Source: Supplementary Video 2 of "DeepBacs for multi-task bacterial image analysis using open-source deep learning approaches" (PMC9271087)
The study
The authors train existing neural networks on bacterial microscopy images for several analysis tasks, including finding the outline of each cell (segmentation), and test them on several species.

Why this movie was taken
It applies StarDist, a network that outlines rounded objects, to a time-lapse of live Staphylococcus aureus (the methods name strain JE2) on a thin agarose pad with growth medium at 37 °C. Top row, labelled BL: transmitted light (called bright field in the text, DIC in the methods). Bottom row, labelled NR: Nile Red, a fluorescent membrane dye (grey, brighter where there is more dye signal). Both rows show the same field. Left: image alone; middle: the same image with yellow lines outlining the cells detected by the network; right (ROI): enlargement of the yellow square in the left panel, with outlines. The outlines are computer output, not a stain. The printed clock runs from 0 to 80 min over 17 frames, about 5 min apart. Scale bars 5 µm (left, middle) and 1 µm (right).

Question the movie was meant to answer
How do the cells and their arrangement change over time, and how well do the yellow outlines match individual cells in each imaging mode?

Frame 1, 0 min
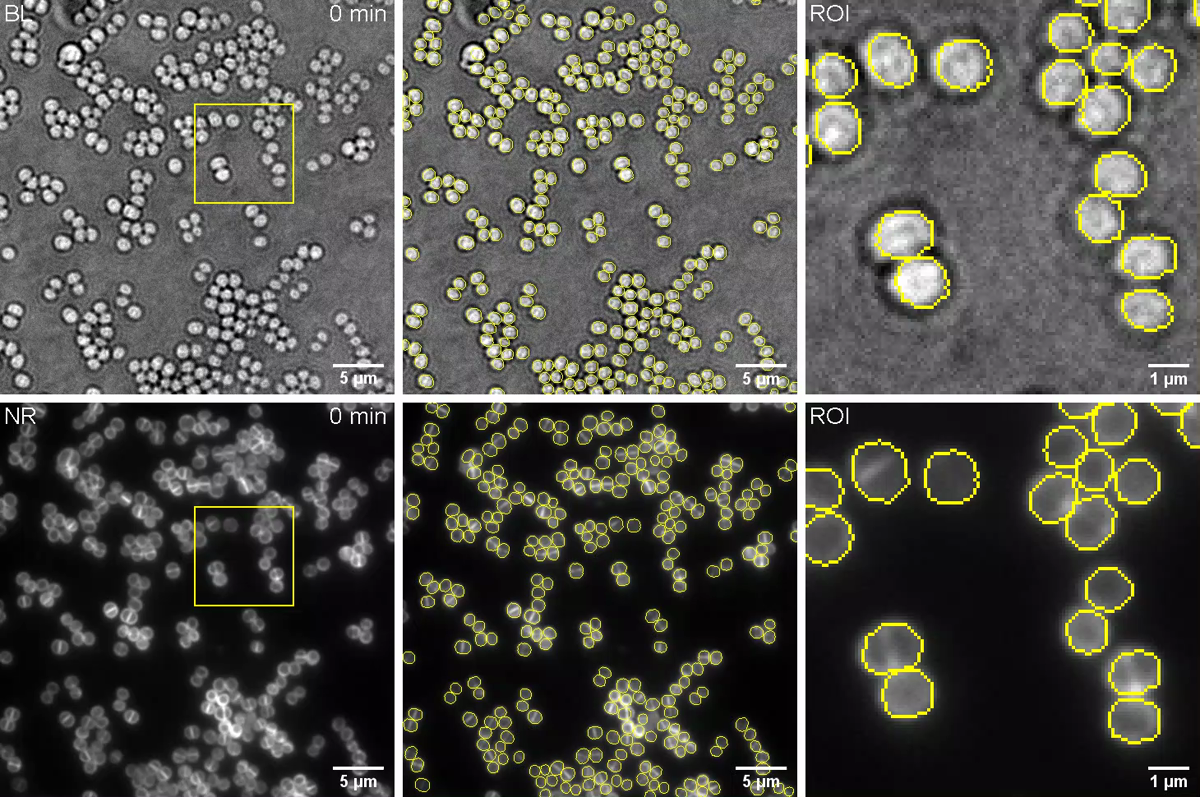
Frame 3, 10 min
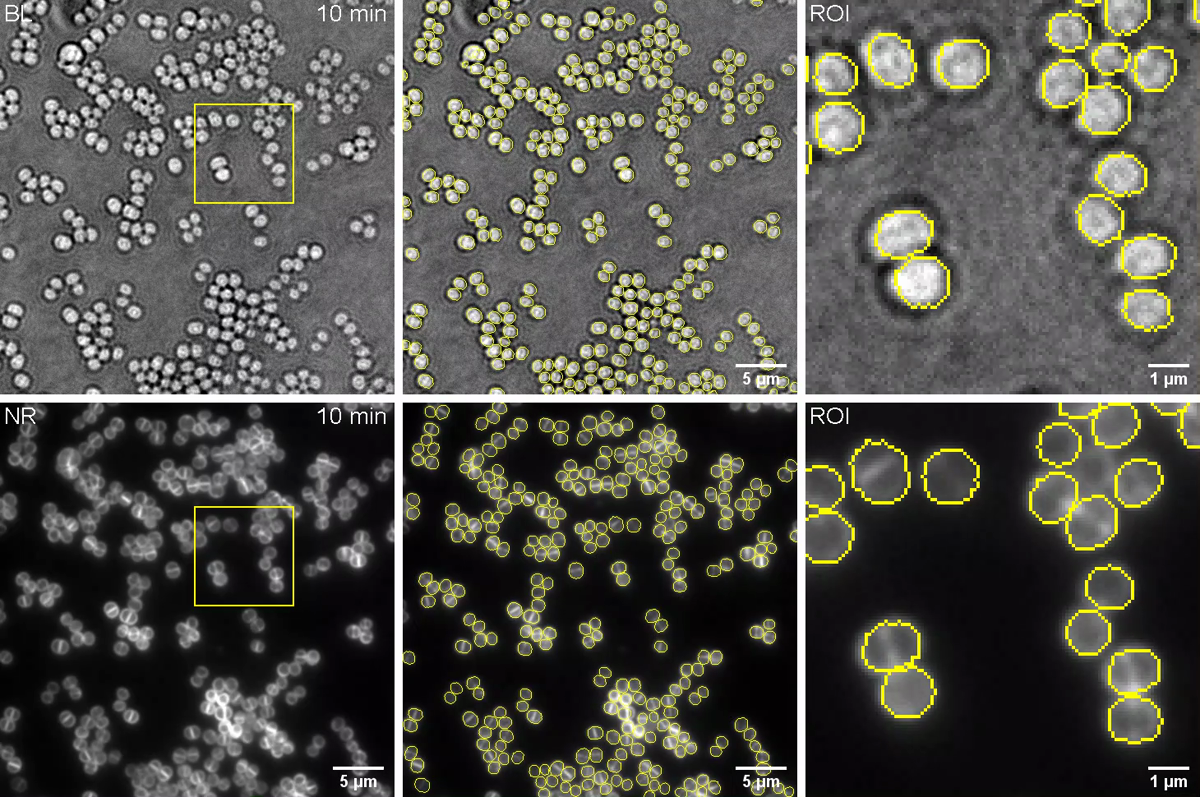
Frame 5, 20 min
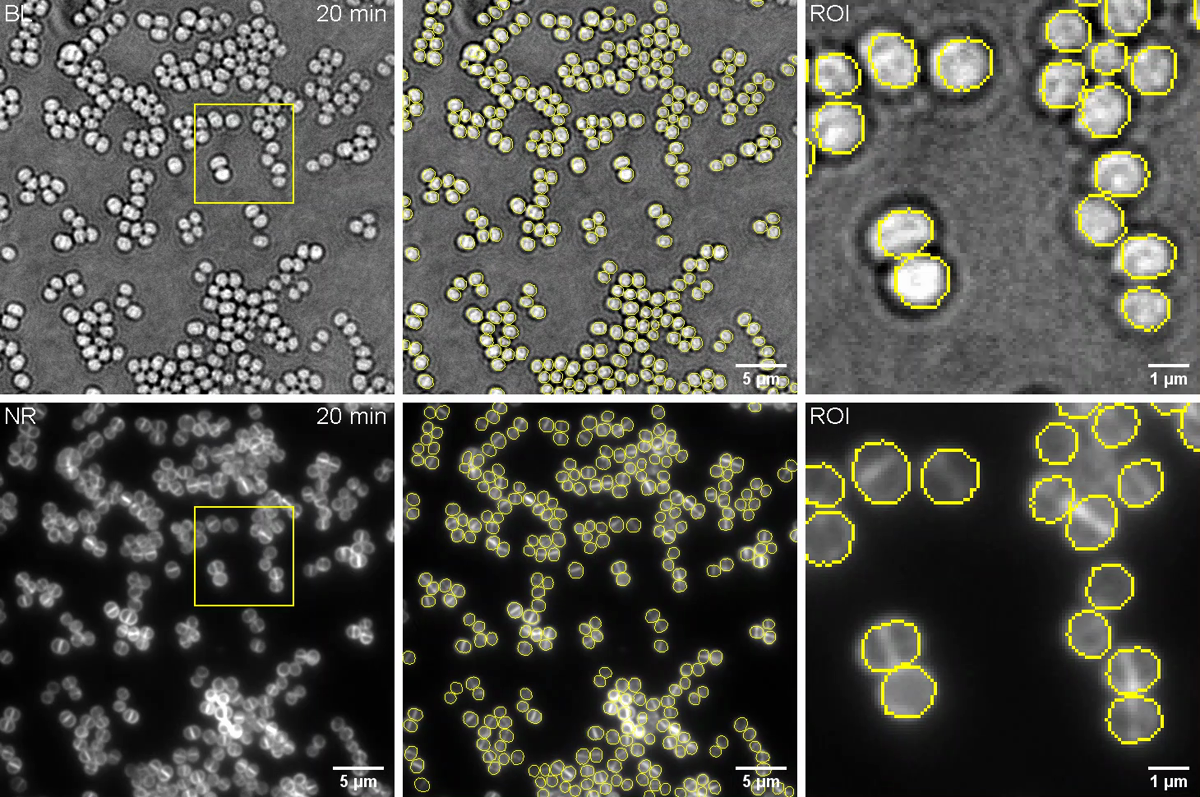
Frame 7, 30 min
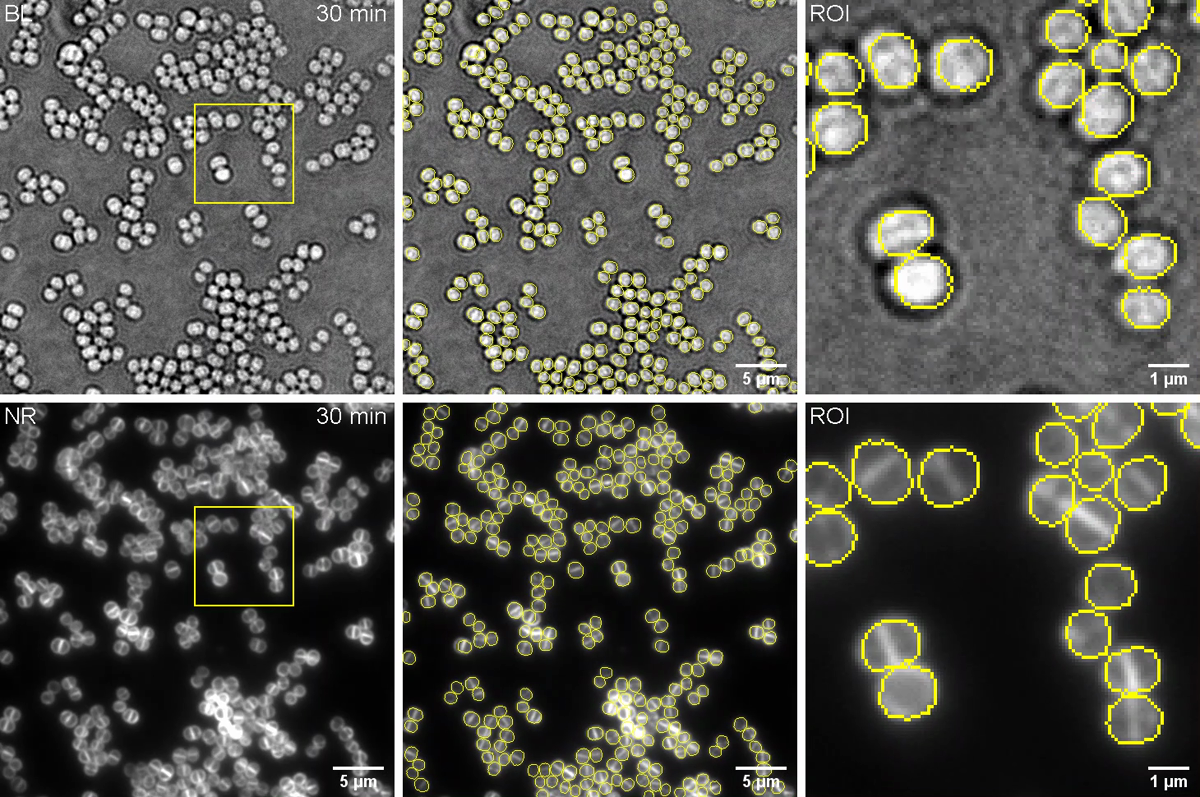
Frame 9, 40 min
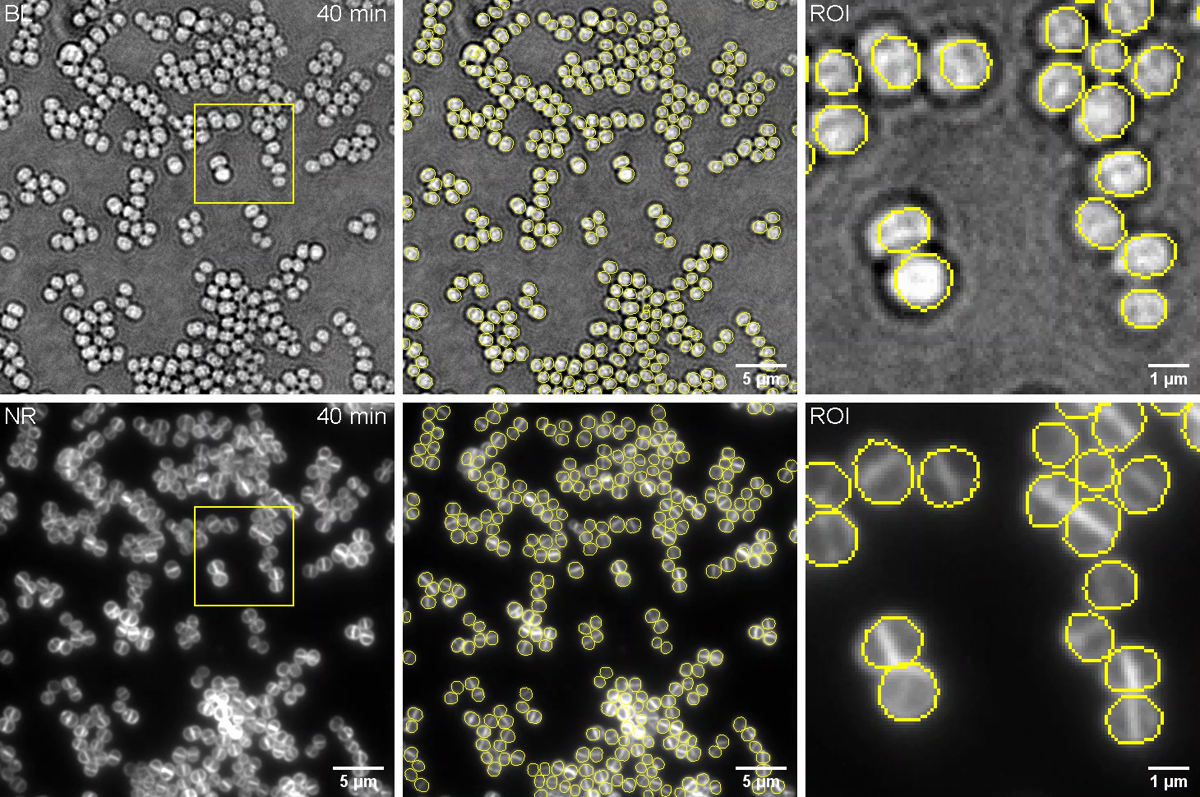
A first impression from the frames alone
High transmitted-light brightness may mark a septum lying flat to the pad. Seen: this coccus is much brighter in transmitted light than its neighbours from 0 min, becomes almost saturated by 30-45 min, and drops to ordinary brightness when two daughters appear at 50 min. Its Nile Red signal stays even, without a band, and looks brighter by 30-40 min. Inference: the cell is tall because its division axis points out of the pad, and a face-on septal disc adds uniform membrane signal. Brightness that builds up and then collapses could be a label-free sign of septa that an edge-on band search misses. Only one clear case is seen, and focus could contribute.

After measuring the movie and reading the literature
One bright round coccus before an unseen split
One Staphylococcus cell really is about the brightest in the field before it splits without a visible membrane band, and its division wall may have lain roughly flat to the pad, but the only other clear band-free splitter found had ordinary brightness, so brightness as a marker is unproven.

Staphylococcus aureus can divide in any plane relative to the slide. An upright septum shows as a Nile Red band; a flat one would not. The first reader proposed that one very bright, band-free coccus marks a flat septum. The decisive test, a z-stack, is not available here, so orientation and cause stay inferred.

Seen: the cell is real and unusual. In transmitted light it ranks first in 9 of the first 10 frames, 3-3.5 robust SD above the field, and remains an outlier after allowing for size, crowding and position. Its band score is about zero for 45 min, and at 50 min there are two ordinary-brightness daughters with a bright interface.

The claimed build-up is not supported. The whole field brightens at 20-25 min, and the cell's contrast relative to isolated cells is flat (1.49-1.65). Clipping limits this test, but the dark fringe shows no clear trend. The Nile Red rise (25%) is matched by isolated cells (23%). Filling-in (centre/edge 1.03 to 1.25) and a 43% larger outline are specific changes.

A roughly flat septum is the best reading for this one cell (about 65%). Against it, daughters lie side by side, requiring an unseen swing, plausible given fast hinged separation (PMC4999543); and the disc is as wide as the partner's long axis, not its shorter septal axis.

Brightness as a marker did not pass the reader's own test. Of 2 clear band-free splitters, 1 is bright and 1 is ordinary. Across 43 and 106 automatic splits, brightness is unrelated to band score. Two low-band cuts in the 43 lean the reader's way (p 0.053 and 0.02), but include the focal cell and rejected events, and the larger set shows nothing. Crowding errors make the negative weak.

One lead remains: both clear cells lose more contrast at splitting than any of 35 banded splits (0.62 and 0.48 against a maximum of 0.43). It is post hoc, n of 2; only 2 of all 8 low-band events show it, and focus may explain the second. The paper's 25-s DIC series could help; its 3 planes at 125 nm span little of a cell.

The source paper treats the movie only as segmentation. Planes in all orientations (PMC3439403) and divisions parallel to the slide hindering 2D imaging (PMC7427965) are published. What is left as new is slight. Neither other movie opened could test it.

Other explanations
1. Brightness reports cell height, so flat septa tend to look bright (first reader): about 25% as a usable marker. For: focal cell, the p 0.02 cut in a check, the large falls at splitting. Against: the second band-free splitter is ordinary; no relation in 106 events.
2. Focus or height offset of this one cell: bright centre with dark ring suggests brightness depends on height relative to focus (inference). The touching partner is no outlier, so a regional focus shift is unlikely; a cell-specific offset is untested and overlaps with (B).
3. Cell size: brightness correlates with radius (rho 0.26-0.45), but the cell stays 3.2-4.3 SD high after correction.
4. Display scaling or clipping: explains the apparent build-up, not the outlier status.
5. No septum, or a tilted or out-of-focus one: about 30-35%; the finished interface at 50 min argues against no septum, but tilt is not excluded.
6. Drift or splice: registration shifts are 0 in both rows (weak, printed overlays are included) and neighbours are continuous.

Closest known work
NEAREST: PMC7427965 (opened by passages): S. aureus with Nile Red; says daughters from divisions parallel to the slide become superimposed, often hindering imaging, and uses z-stacks for plane orientation. Same: divisions parallel to the slide that 2D imaging misses. Differs: no transmitted-light brightness cue in the passages read; here daughters end side by side.
PMC3439403 (opened by passages): Z rings in spherical cells such as S. aureus lie in all possible planes. Differs in label (FtsZ).
PMC4557339 (opened by passages): elongation perpendicular to a complete septum before splitting; supports a tall cell if the axis is vertical.
PMC4999543 (opened by passages): millisecond, hinged separation.
PMC3928359 (abstract only): bright-field imaging of phase objects in 3D; general optics.
Left as new: only one bright band-free cell and an untested fall-at-splitting idea (n = 2).

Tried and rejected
Filled-outline segmentation lost the focal cell in many frames; replaced by ring matching. A check gave no output. Loose detections of a check include gaps between cells, so its field medians (84-97) were not used; the filtered set of a check was. Large band-free against banded cells within sampled frames 1-15: no significant difference (p 0.07-0.98), though band-free includes cells too young to have a septum. A very large bright cell near BL (55,77) scored as band-free has internal bands. Low-band automatic splits were viewed (not every one of the 17); most seen are crowding or band-score misses, so only 2 were kept. Searches for a transmitted-light cue of division orientation in cocci found none; weak evidence of absence.

